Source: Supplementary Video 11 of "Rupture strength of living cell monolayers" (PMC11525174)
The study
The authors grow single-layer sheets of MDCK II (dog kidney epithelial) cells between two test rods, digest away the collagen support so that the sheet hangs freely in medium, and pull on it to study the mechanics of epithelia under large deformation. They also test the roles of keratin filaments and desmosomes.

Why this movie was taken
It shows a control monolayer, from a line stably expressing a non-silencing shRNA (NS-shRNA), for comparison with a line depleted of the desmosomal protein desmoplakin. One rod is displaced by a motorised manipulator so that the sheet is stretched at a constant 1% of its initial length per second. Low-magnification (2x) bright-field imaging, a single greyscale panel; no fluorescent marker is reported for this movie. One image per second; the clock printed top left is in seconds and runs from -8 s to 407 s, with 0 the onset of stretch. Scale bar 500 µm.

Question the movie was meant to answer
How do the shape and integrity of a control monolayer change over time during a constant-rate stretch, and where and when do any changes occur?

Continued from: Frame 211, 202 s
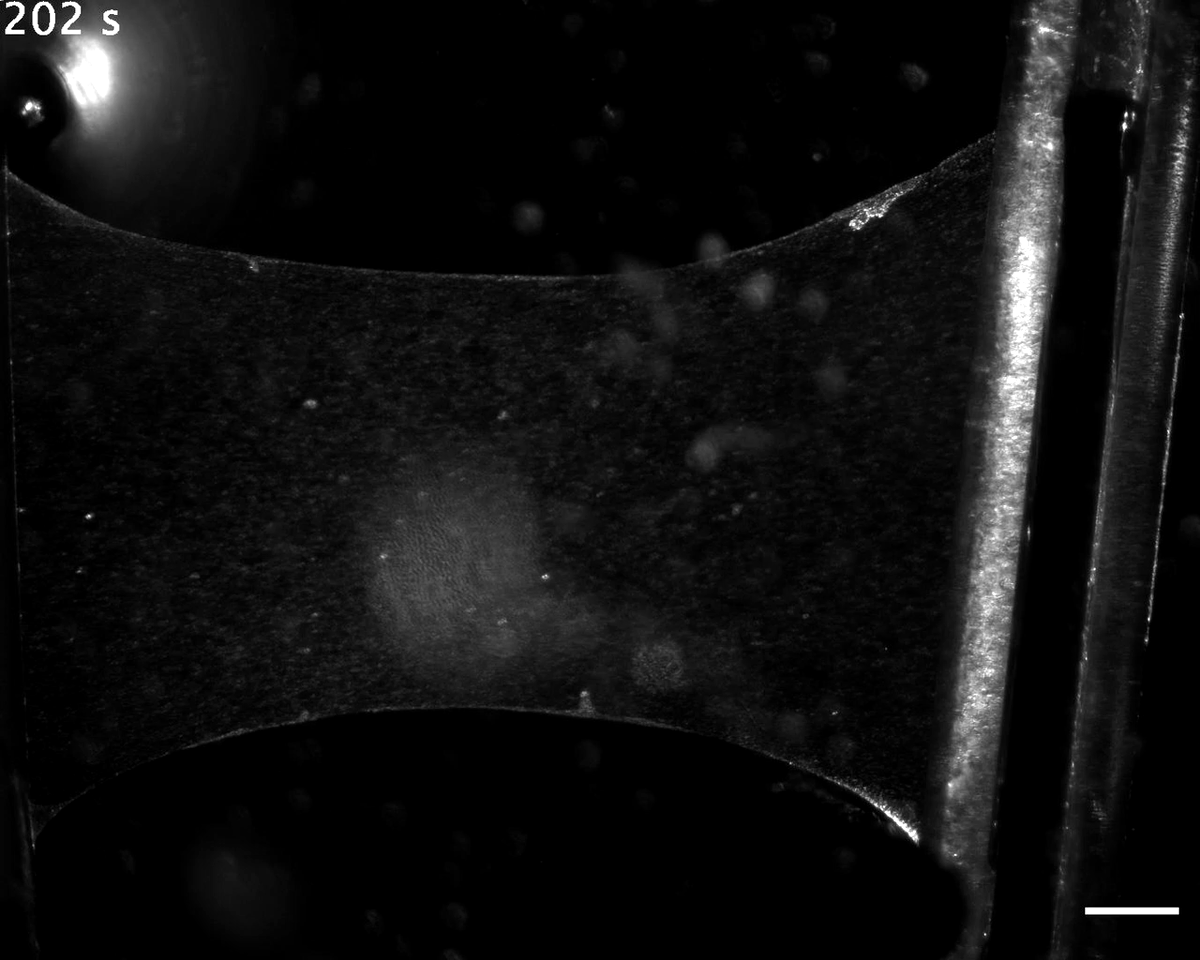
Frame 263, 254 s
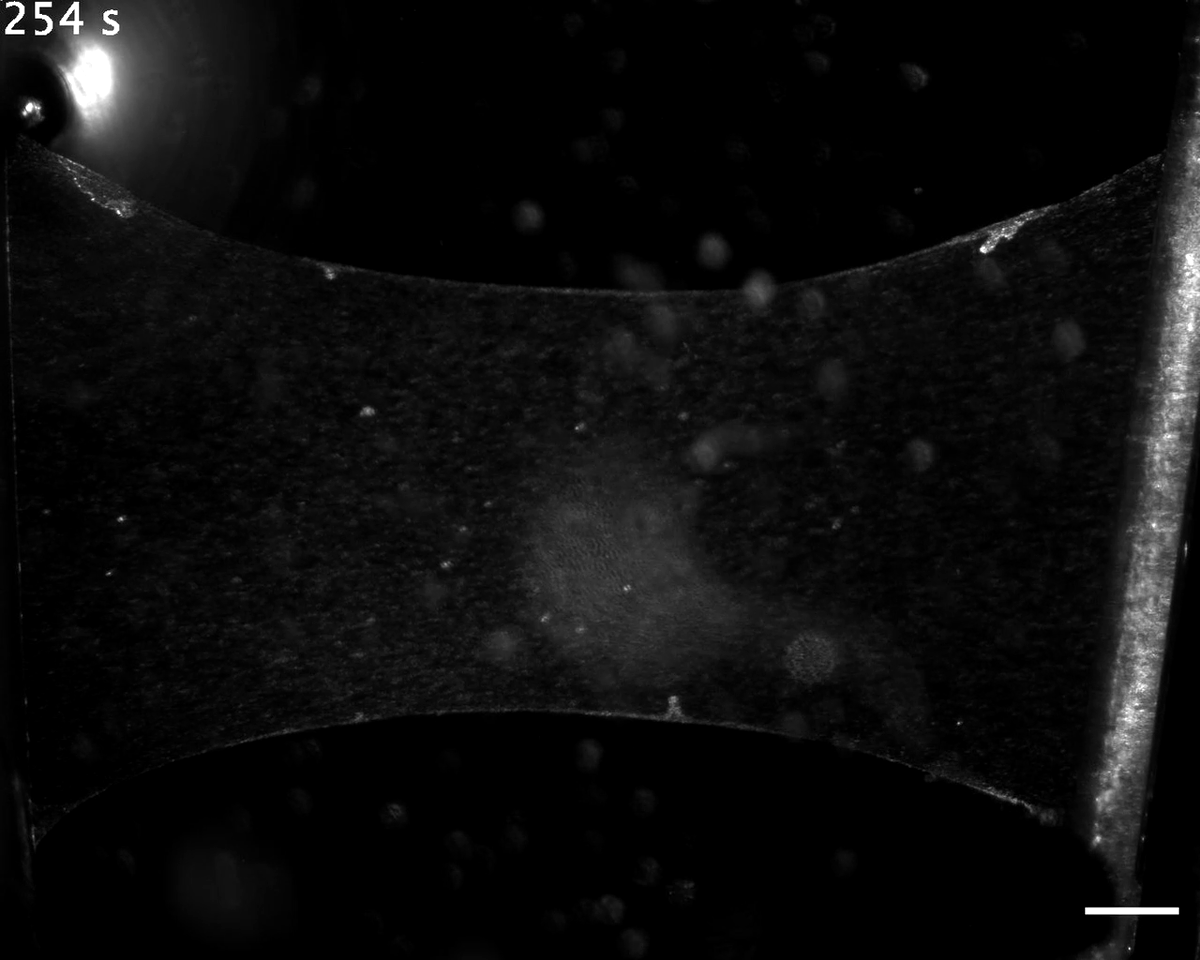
A second local release occurs in the control sheet, at the upper corner by the stationary rod, while the main sheet remains coupled under about 250% imposed strain (gap about 6.0 mm). Between 216 and 217 s the corner edge snaps straight, a mark on the adjacent free edge springs roughly 100 µm away from that rod, and a ragged, granular layer comes loose. It then contracts into a compact, strongly scattering flap, while the edge still reaches the rod. This resembles the earlier corner event: tissue in a fold has probably torn or peeled, then recoiled elastically and contracted.

The attachments now yield persistently as well. The gap grows about 17%, but interior specks separate by only about 12%, and those beside the stationary rod leave it at about 2 µm/s, including one that came out from the rod's edge. Interior cells have therefore lengthened by roughly 185%, and gradual peeling at the rods probably supplies much of the rest. No crack runs inward, so neighbouring junctions have absorbed the shed load, probably aided by desmosome-linked keratin. The waist narrows to about 2.3 mm, so cells would average roughly 35 to 40% of starting thickness at constant volume.

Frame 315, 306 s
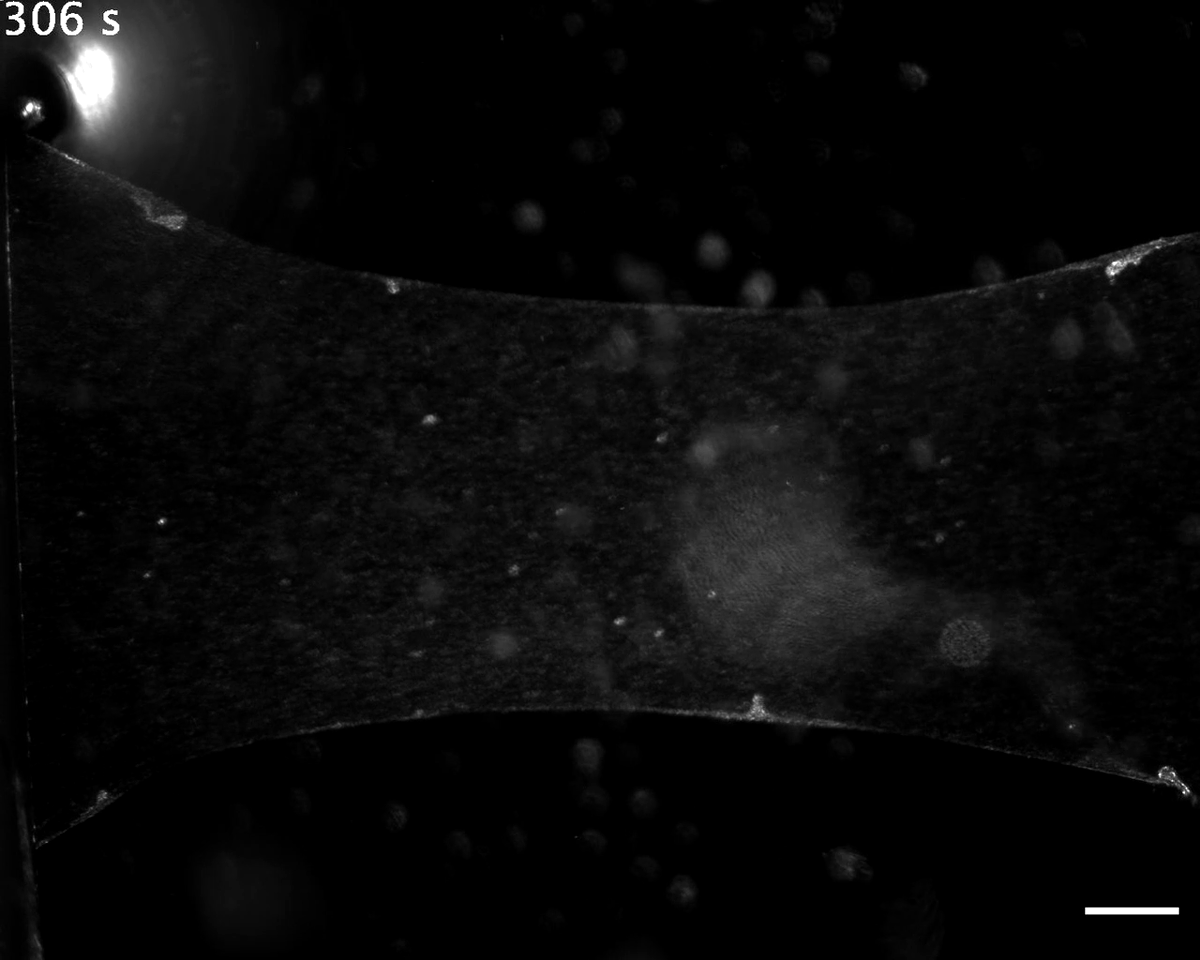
The control sheet continues to yield at its attachments, while its interior cells stay coupled and stretch less than the imposed strain. The gap should grow about 15%, to roughly 6.9 mm (306% strain), assuming the rod kept its rate after leaving view. Specks across the middle separate by only about 9%, yet those nearest the stationary rod drift steadily about 200 µm away from it, over twice the even share. Two such specks, one of which came out from the rod's edge, separate by only about 10% while the nearer one almost doubles its distance from the rod. The extra length is therefore added right at the rod, which favours peeling or sliding over a broad band of overstretched cells. Interior cells have lengthened by roughly 210%.

Both lower corners release in turn, the stationary-rod one by about 266 s and the moving-rod one at about 270 s: their edges gather into ragged, strongly scattering tufts, which compact as the adjoining edges straighten. Fewer cells probably then carry load at each end, raising local stress. No crack enters the sheet, whose waist narrows only to about 2.2 mm. Taut desmosome-linked keratin could explain the interior's resistance.

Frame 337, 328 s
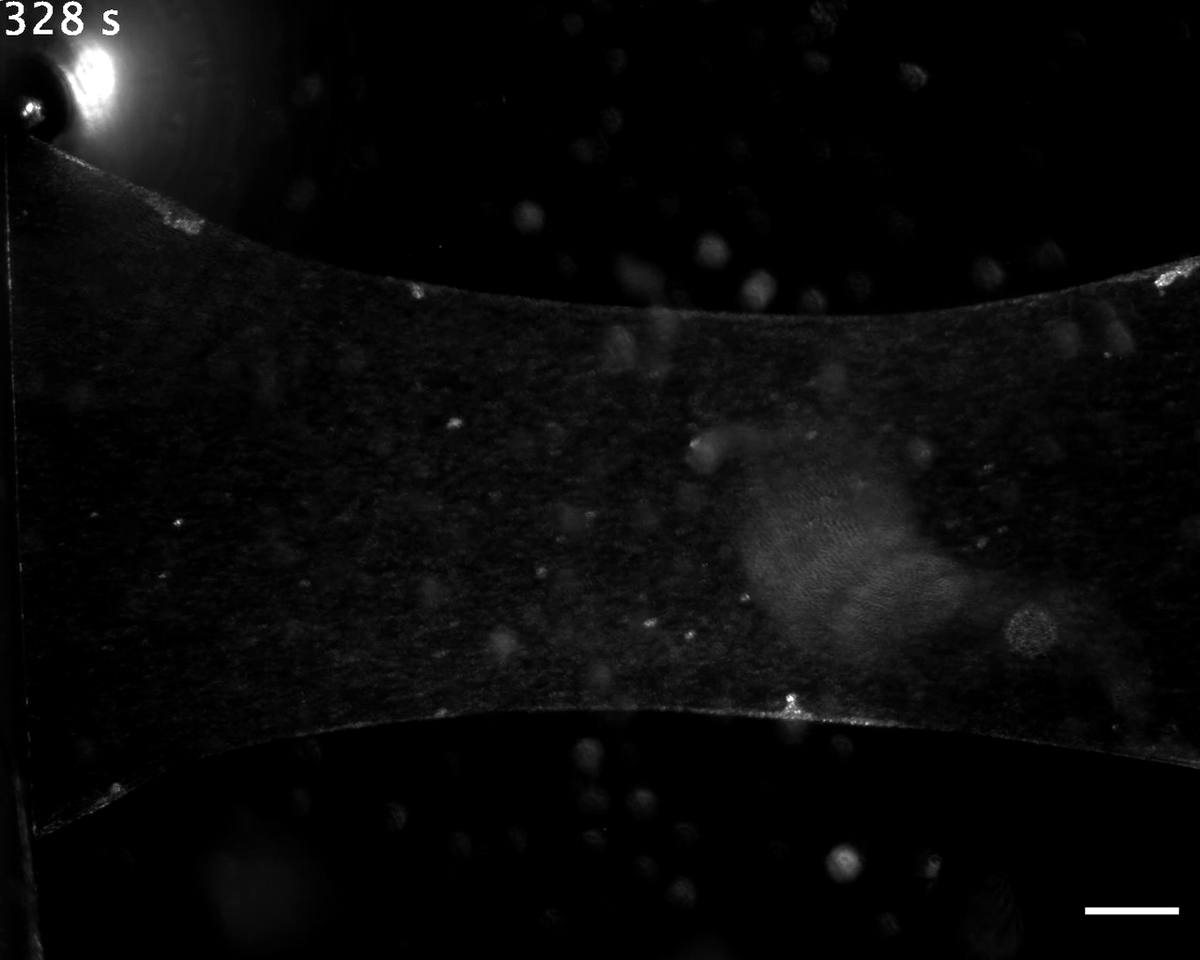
The control sheet's cells stay coupled to a nominal 328% strain (inferred gap about 7.3 mm), while yielding at the ends still spares the middle. The imposed gap grows about 5–6%, but central specks separate by only 3–4%. Specks nearest the stationary rod drift about 90 µm, roughly twice their even share, and tissue toward the moving rod also lengthens more than average. The drift is gradual, so the attachment zones appear to creep rather than snap.

The lower edge's contact with the stationary rod also seems to shift inward by some 70 µm, favouring partial peeling there, although rupture of overstretched cells remains possible.

Marks on opposite edges converge by about 2%, and the waist falls to about 2.1 mm. Central area is therefore almost unchanged: cells there are probably now narrowing sideways more than thinning, as shrinking attachments restrain their width less. Desmosome-linked keratin may keep this interior stiff, but force is not shown. No crack crosses the visible sheet.

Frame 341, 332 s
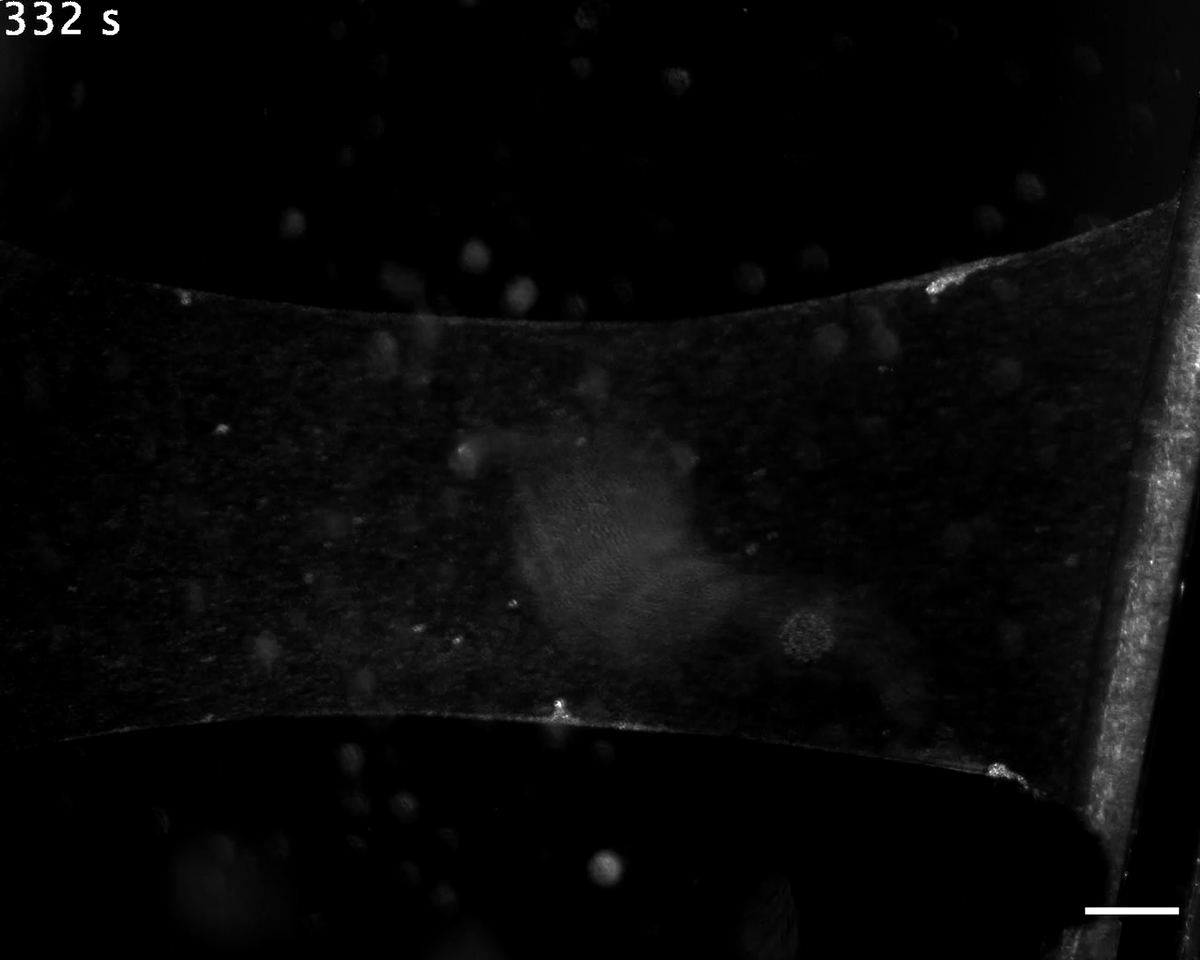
The control sheet's cells still bridge both rods at about 330% strain, and over these 4 s they simply go on extending, with no new release. The field was moved along the sheet, which accounts for the large apparent shift. It brings the moving rod back into view and gives a gap of roughly 7.3 mm, supporting the earlier assumption of a constant rate. Relative to one another, tissue specks separate by under 1%, too little to tell creep near the ends from even stretch. The waist stays near 2.1 mm.

The moving-rod end shows where the load now enters. The upper free edge still reaches the rod, with its old flap now over 1 mm away. At the lower corner, the edge turns abruptly outward beyond the compact tuft, which suggests lost or weakened tissue there, but no crack runs inward. The darker tissue beside this rod may be thinner, though illumination could also explain it. Desmosome-keratin coupling probably helps contain these edge flaws.

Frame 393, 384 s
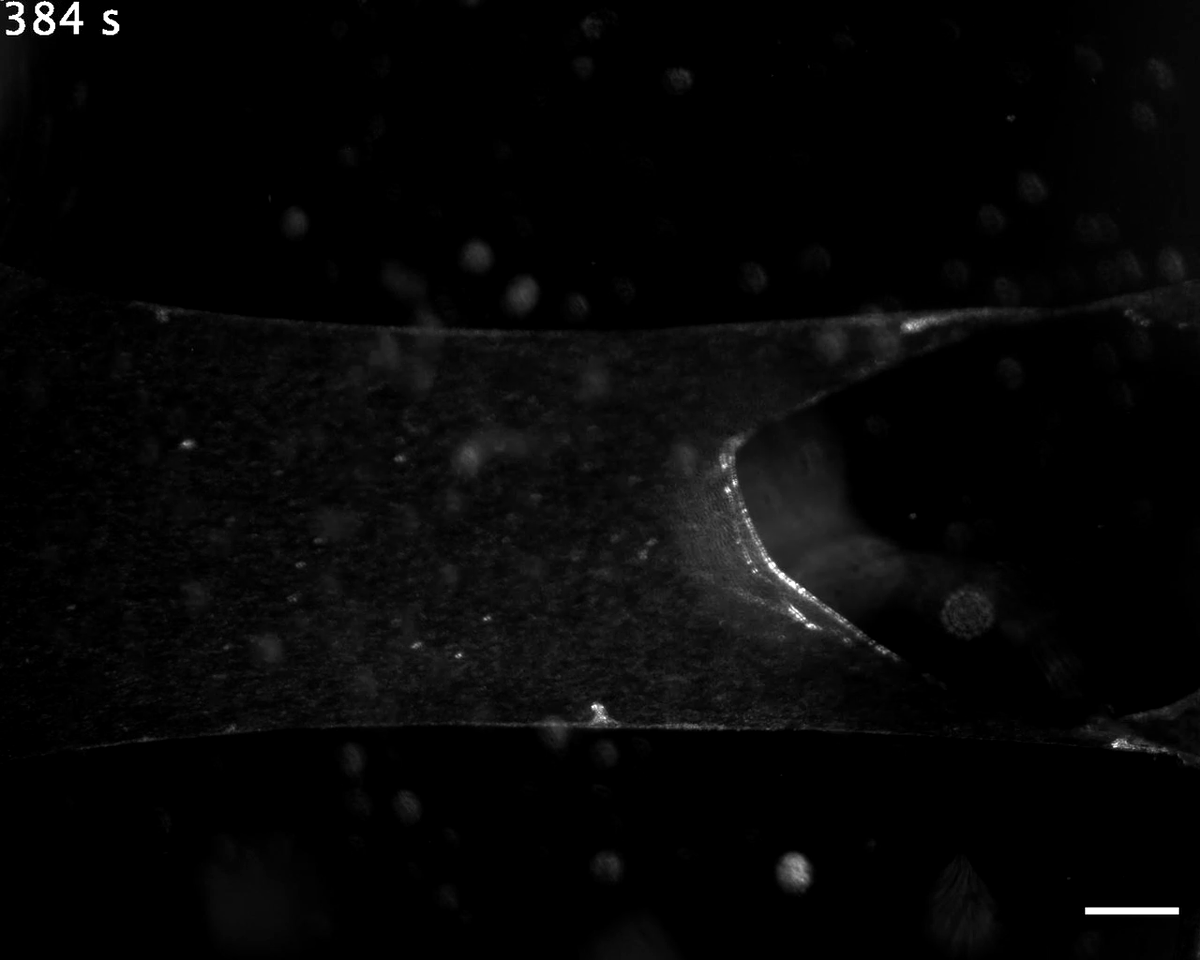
The control sheet finally ruptures, at a nominal 378% strain, from a hole that starts inside the tissue. The middle has been lengthening only about 5% against an imposed 10%, and the waist has narrowed to about 2.05 mm. From about 361 s a gap roughly 100 µm wide darkens to background level in the tissue toward the moving rod, about 1.5 mm from that rod and over 0.5 mm inside the upper edge. It moves with the sheet and barely widens for some 15 s, so surrounding junctions hold it. Between 377 and 378 s it doubles in width, reaches about 1 mm by 380 s and over 2 mm by 382 s. Ragged tissue remains on the rod side, so the tear runs through the sheet, between or across cells, rather than starting as peeling from the rod or from a corner flap.

Marks on the upper edge spring back about 400 µm within seconds and the waist widens to about 2.2 mm, showing that the cells still stored elastic tension. Narrow bridges of tissue above and below now carry the load. The strongly scattering, beaded rim probably marks recoiled cells bunching or curling. Once started, the crack outran whatever desmosome-linked keratin could restrain. The glow and stippled disc persist over the hole, confirming that they are not part of the sheet.

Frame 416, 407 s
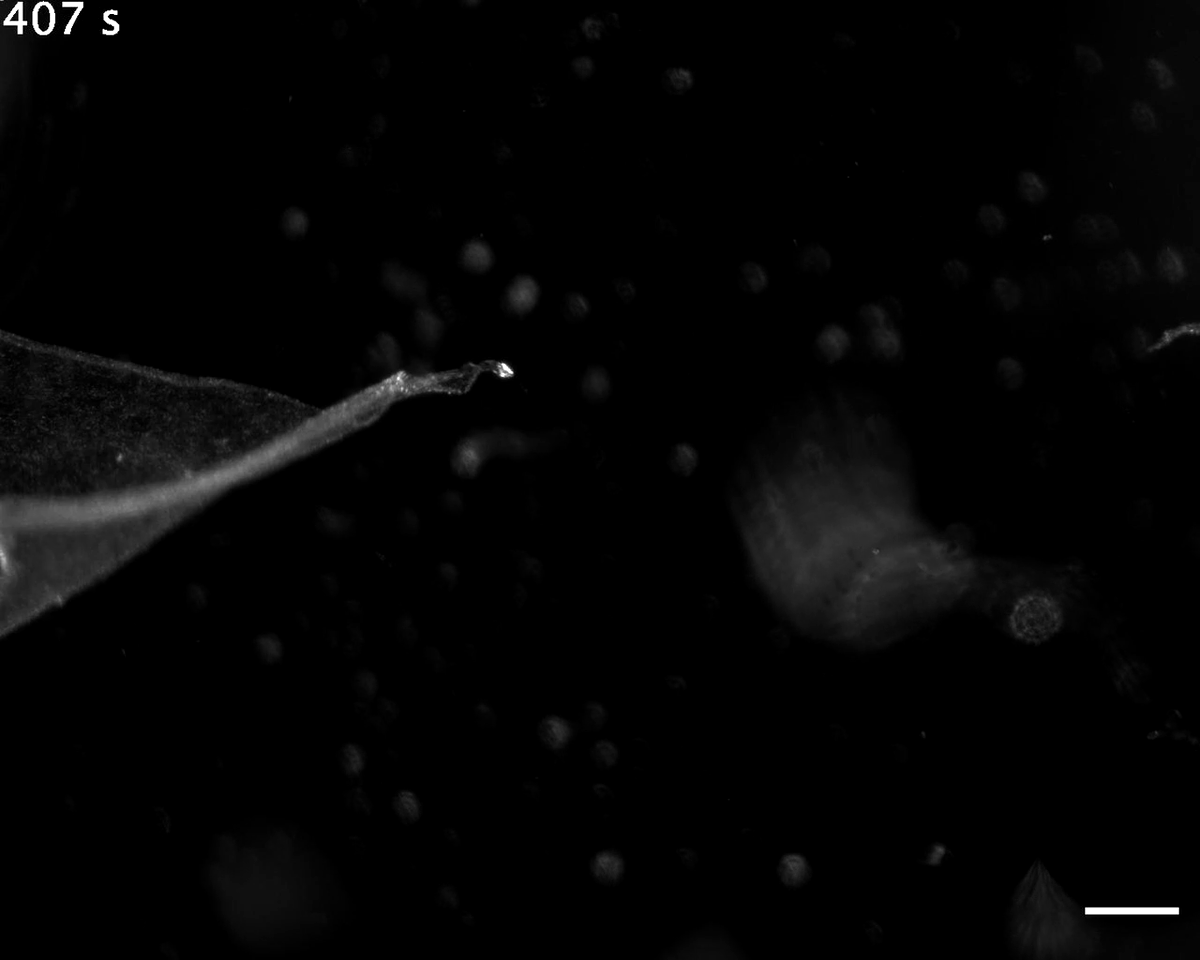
The control sheet now fails completely, one remaining bridge at a time. From 384 to 392 s the hole's rim retreats about 500 µm, over twice as far as the lower-edge projection, so cells between them are shortening as stored tension is released. The lower bridge thins, then parts between 394 and 395 s. The freed lobe recoils, gathers at the torn edge by 399 s and folds back over the sheet by 401 s, while the upper bridge stays taut. It gives way between 404 and 405 s, at roughly 405% nominal strain, and the sheet springs back by millimetres.

Ragged tissue remains on the moving-rod side of both bridges, so these final breaks, like the hole that began inside the tissue, probably passed through cells or junctions rather than peeling cleanly off the rod. The part of the retracting sheet in view stays whole, scattering more where it doubles over, which suggests that interior coupling outlasted the torn region. Known actomyosin asymmetry in suspended epithelia could aid curling. Intact desmosomes may preserve that cohesion, but only comparison with the desmoplakin-depleted line can test this.

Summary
A suspended MDCK sheet carries load only through its cells and their junctions. From 0 to about 170 s the control sheet stretched smoothly to roughly 170% imposed strain; its interior cells took about 130 to 135%, evenly, and the rest was gained beside the rods, where tissue was slowly drawn out. The waist stayed near 2.4 mm, so the cells probably thinned rather than converging sideways. Folded tissue then released at the corners (170–171 s, 216–217 s, by about 266 s and at about 270 s), recoiling into compact flaps without starting a crack. From about 190 s the ends gave increasingly, probably by peeling, and the waist narrowed to about 2.05 mm by 375 s. A small hole appeared inside the tissue from about 361 s and tore open at 378 s. The lower bridge parted at 394–395 s and the upper at 404–405 s, and the sheet sprang back. In other work, actin dominates at small deformation and intermediate filaments at large strain (PMC13558057). That handover fits this behaviour, but neither network is visible here.

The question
The control monolayer stayed in one piece to about 360% nominal strain (roughly 240% in its interior), then failed completely by about 405%. The interior stretched evenly through 115 and 165 s; two corners had released by 254 s and the attachments were yielding, while the main sheet stayed continuous. The fatal tear began as a gap about 100 µm wide, about 1.5 mm from the moving rod and over 0.5 mm inside the upper edge, and spread over 2 mm between 377 and 382 s. The 407 s frame shows the detached, folded sheet.

The movie answers shape, timing and site of failure clearly. Whether the tear passed between cells or through them is not resolved, nor is how much tissue peeled off the rods. One control sheet cannot show desmoplakin's role.

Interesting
1. The middle of the sheet nearly stopped gaining area at about 300% imposed strain, when lengthening was matched by narrowing. Its cells may have stiffened as keratin tightened, or peeling ends may simply have shed its load. The shift is fairly certain, its cause is not. Rod strain also overstates cell strain, so strain should be measured from tissue marks. Force measurement with keratin imaging, repeated in desmoplakin-depleted sheets, would test this.

2. The sheet recoiled strongly after more than six minutes of stretch, although cortical actin typically turns over within tens of seconds. A longer-lived network, probably keratin, may store elastic energy, though continued loading also renews actomyosin tension. Recoil is clear, its source a guess. Laser cuts after different holds, with and without myosin inhibition or keratin disruption, would help.

3. Corner flaws did not start the fatal crack, although the first was present for about 200 s; the hole began elsewhere, stayed near 100 µm for some 15 s, then ran. Neighbouring cells may arrest a gap until it passes a critical size or load. Confidence is moderate: the flaws may have been slack folds outside the load path, and this is one sheet. In the companion movies of one wild-type and one desmoplakin-depleted sheet, a tear grew inward from a free edge instead. Notches cut at known strain in both lines would test this.

